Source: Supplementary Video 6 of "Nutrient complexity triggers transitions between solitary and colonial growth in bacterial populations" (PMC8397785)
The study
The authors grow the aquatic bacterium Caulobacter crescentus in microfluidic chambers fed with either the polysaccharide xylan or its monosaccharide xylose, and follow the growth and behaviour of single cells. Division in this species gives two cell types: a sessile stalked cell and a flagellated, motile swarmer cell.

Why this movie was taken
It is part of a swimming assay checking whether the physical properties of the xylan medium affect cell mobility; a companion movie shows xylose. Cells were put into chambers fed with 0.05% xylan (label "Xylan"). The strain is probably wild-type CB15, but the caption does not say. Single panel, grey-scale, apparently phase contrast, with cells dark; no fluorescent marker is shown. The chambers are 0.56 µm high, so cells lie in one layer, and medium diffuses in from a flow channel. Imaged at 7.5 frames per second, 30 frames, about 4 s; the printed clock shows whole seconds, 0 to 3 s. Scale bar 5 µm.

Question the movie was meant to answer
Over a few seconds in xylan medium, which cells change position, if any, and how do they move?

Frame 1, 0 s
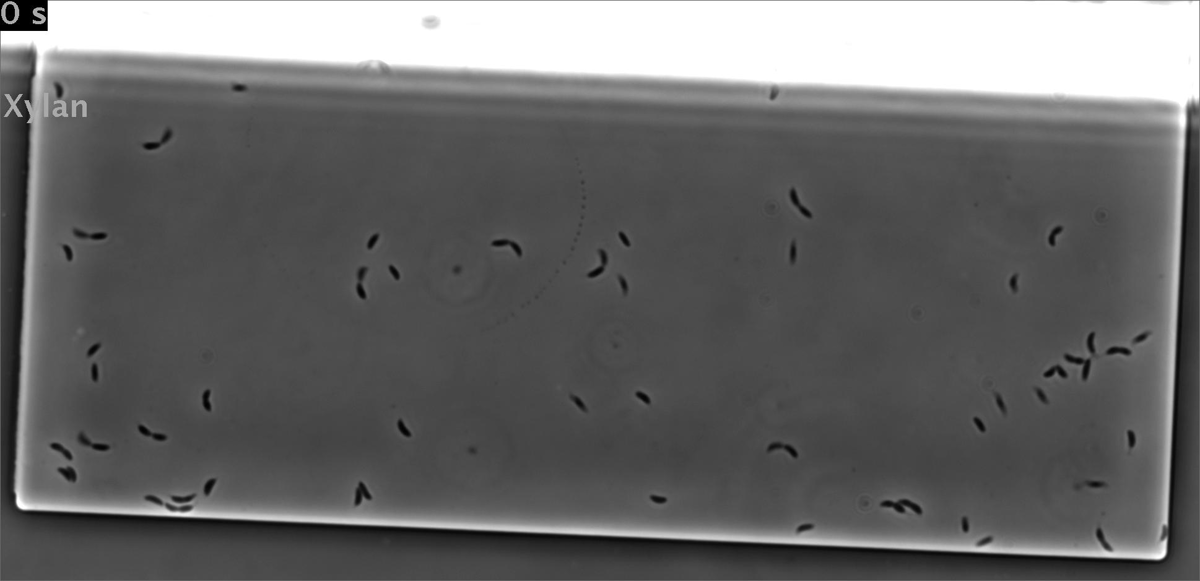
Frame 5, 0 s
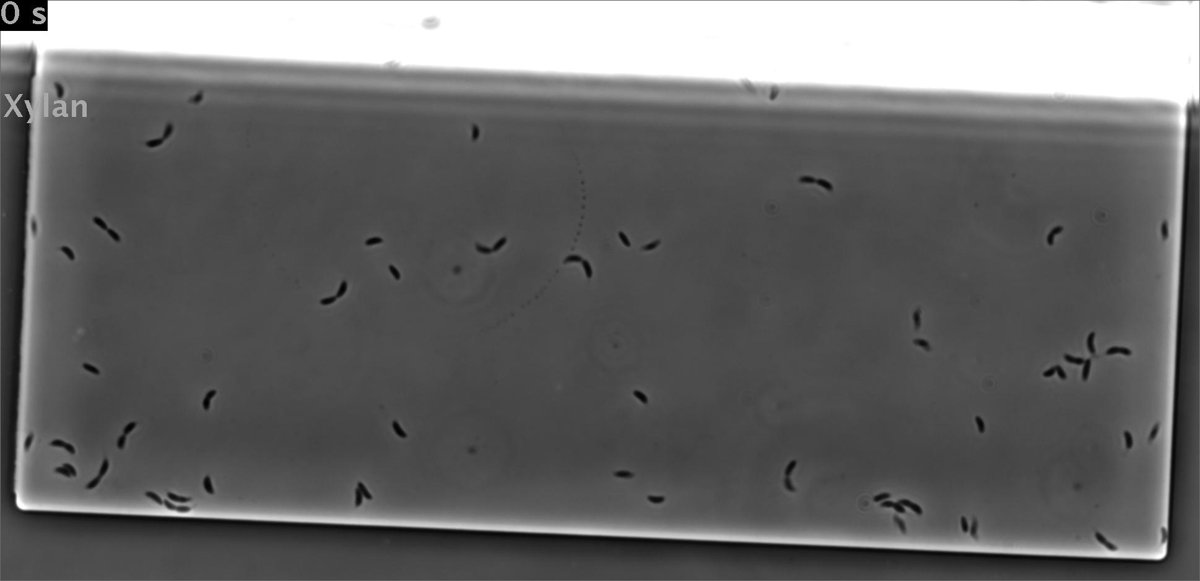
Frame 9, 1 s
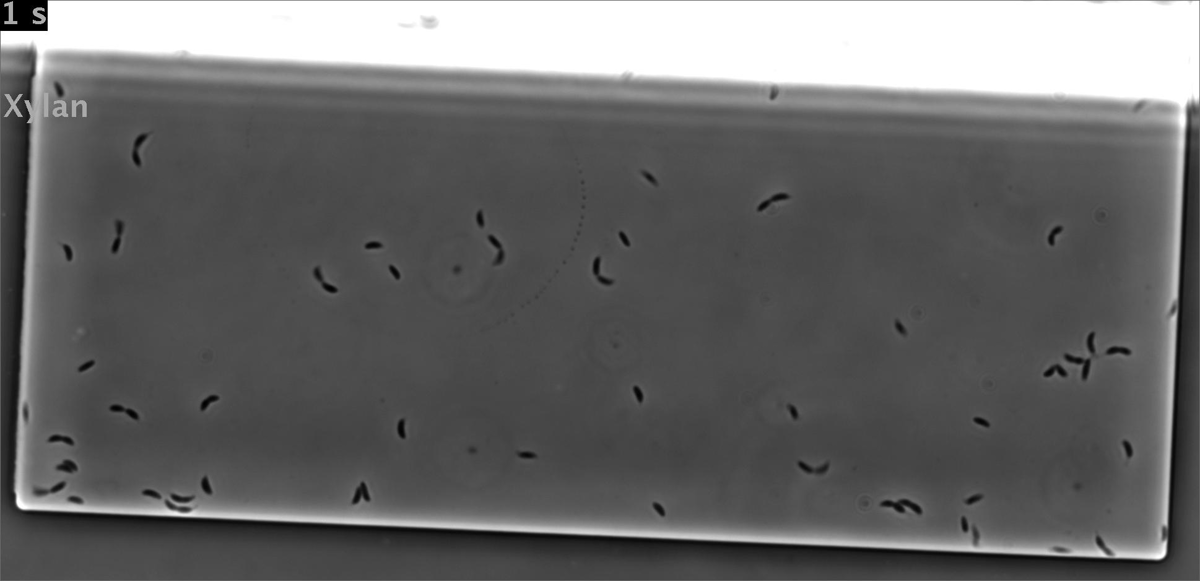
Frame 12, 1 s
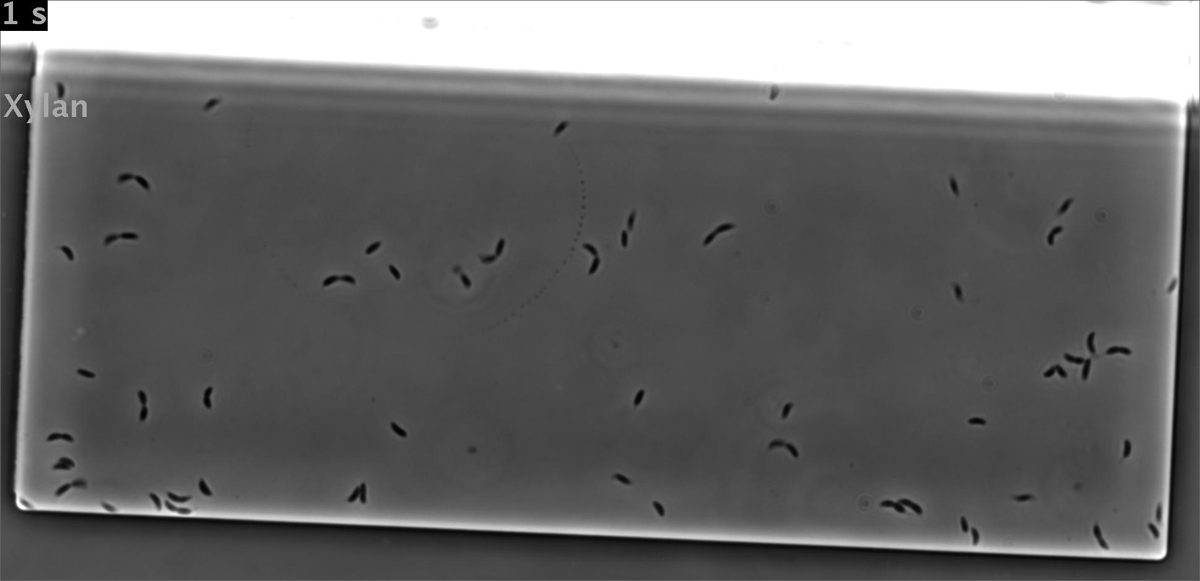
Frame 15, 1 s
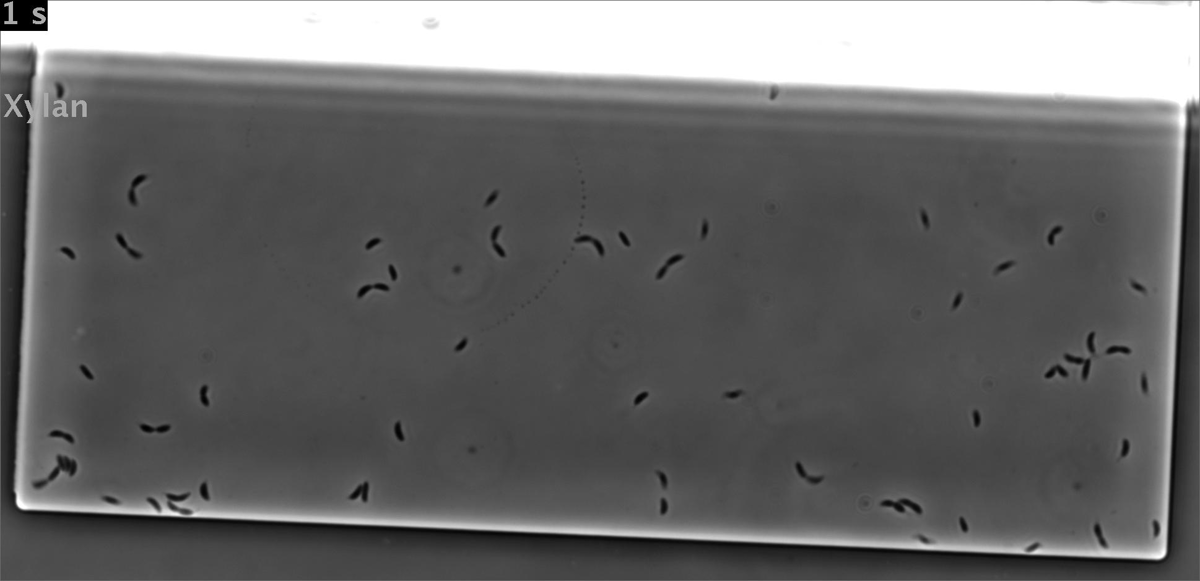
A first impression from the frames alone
This 'circling' pair turns around one of its own poles, so it is probably tethered rather than swimming freely. Notes 1 and 5 read this pair as unanchored and swimming in a tight circle. The full series shows otherwise. Its long axis always points along the radius of the circle, not along the path: the body is horizontal at the sides of the circle (frames 7, 14-15, 22) and upright at its top and bottom (frames 4, 12, 18, 25). One end stays within about 1-1.5 µm while the other sweeps a circle about one pair-length in radius. It makes nearly two clockwise laps of about 2 s each, and the second retraces the first. A body that swims in circles should lie along its path and its circle should wander. Pivoting at a pole is what a holdfast, or a short stalk at the old pole, would give while the flagellum at the swarmer pole pushes the far end sideways. The geometry is seen; the tether is inferred. The earlier statement that such pairs circle without being anchored therefore fails for the best-resolved pair.

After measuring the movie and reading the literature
Dividing cell whirls around one pinned end
A nearly divided Caulobacter cell pair that looks as if it is swimming in a small circle swings around a fixed point just beyond one of its ends, as if that end were stuck to the chamber; 2 of 7 spinning pairs followed in this movie do so.

What cannot be tested comes first: the movie lasts 4 s, nothing labels holdfast or stalk, and no holdfast-less strain was filmed at this rate. So the motion can be measured, but the glue behind it cannot be identified.

Late in the Caulobacter cycle a dividing cell carries a holdfast and stalk at the old pole and a working flagellum at the new one. If the old pole is glued down, the flagellum should swing the body around it; if not, the pair should swim or spin freely.

The sharply waisted pair near the lower left corner was segmented in all 30 frames. It turns 680° clockwise, about 1.9 laps, nearly stopping at frames 8-9 and 28-29. One stationary point explains every frame to 0.05 µm RMS, and the two laps share it to about 0.06 µm. That point is about 0.3 µm outside one pole, on the concave side. The body moves mostly sideways, 71° from its axis. The first reader's account holds with two corrections: the axis is a constant 16-20° off the radius, and the inner pole runs round a ring of 0.64 µm radius.

Stuck cells in this movie have centroid scatter of 0.02-0.08 µm and loose cells 0.23-0.76 µm, so the pivot behaves like a stuck object. A second pair makes 4.8 laps around a point in almost the same place relative to its body (seen). The other five spinning pairs followed have wandering pivots. The count is therefore 2 of 7 anchored at a pole, and the statement must not be extended to all circling pairs.

Some results limit the reading. In xylose, 0 of 5 followed pairs pivot at a pole. One has a fixed pivot inside its body, and another holds a fairly steady off-centre pivot for a while before wandering, so steadiness for a second or so is not proof of a tether. Two of 7 against 0 of 5 is no evidence of a substrate effect. Body-frame averages show no stalk. Holdfast-less NA1000 cells seem to keep their places in such shallow chambers, so pili, wedging or a stuck flagellar pole remain possible.

In the passages read, the source paper used these movies only for swarmer speeds and ignored sessile cells; its swimming figure, Supplementary Fig 9, could be read only as a legend. The nearest precedent is close: bead-attached predivisional cells gyrate under the daughter flagellum, and flagellum-less cells do not (PMC9568603). What is left is an ordinary, well-measured case in a growth chamber: pole anchoring is close to shown for two pairs, and the holdfast is inferred.

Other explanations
1. Free circular swimming. A steady free circler also has a body-fixed pivot, so the fit alone does not exclude it. Against: sideways path, pivot beyond the body, no wander over 4 s, near-stops without drift. About 5%.
2. Pole held by something else: pili, wedging in the 0.56 µm gap, or dirt. For: the gap is about a cell's height, and by eye holdfast-less NA1000 cells keep their places over the first three frames of Video 4, so staying put does not prove a holdfast. Against wedging: the pivot is outside the body. About 20%.
3. The flagellar pole is the stuck one and the motor turns the body (classic tethered cell). Compartment sizes do not exclude it. About 10%.
4. Tracking or drift artefact: drift is 0.1 px or less and the same fit gives large residuals for other pairs. Under 1%.

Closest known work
PMC9568603 (passages opened), the nearest: predivisional C. crescentus attached to a bead gyrate under the daughter flagellum; no gyration in flagellum-less cells; it slows when the halves loosen and is arrested by pili. On glass, the daughter half rotates about its long axis (25-35 Hz). Same: attached mother side, flagellum swings the whole body. Differs: bead in an optical trap. Left as new here: only the setting (shallow growth chamber) and a measured pivot just beyond a pole.
PMC6581867 (passages opened): holdfast-attached crescent predivisional cells in flow, stretched by pili, some with freely rotating swarmer halves. Differs: flow, and no in-plane laps in the passages read.
PMC7568532 (abstract opening only): rosettes moved by flagella of motile members.
Other tethered-cell work on this motor is recalled only, not found in the searches.

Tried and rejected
- Averaging all frames in the body frame to see a stalk: nothing resolved above the phase halo.
- Naming the anchored pole from compartment size: right direction in 2 of 2, but small and blur-biased.
- Extending the claim to all circling pairs: rejected, 5 of 7 in xylan and 4 of 5 in xylose have wandering pivots.
- The free-rod limit as proof: dropped, because wandering pairs exceed it.
- The first tracker lost the faster pair (frames 19-27 only); re-followed over 30 frames.
- Body-frame compartment numbers for the xylose pair are invalid, since the pair covers its pivot in the background image; only its pivot fit is used. Another cell crosses it around frames 18-20; the fit holds with those frames left out.
- One xylan pair (A7) was followed for 26 frames only, and swims as well as turns.
- Persistence for minutes: not testable; of Videos 9 and 4 only a few frames were viewed.

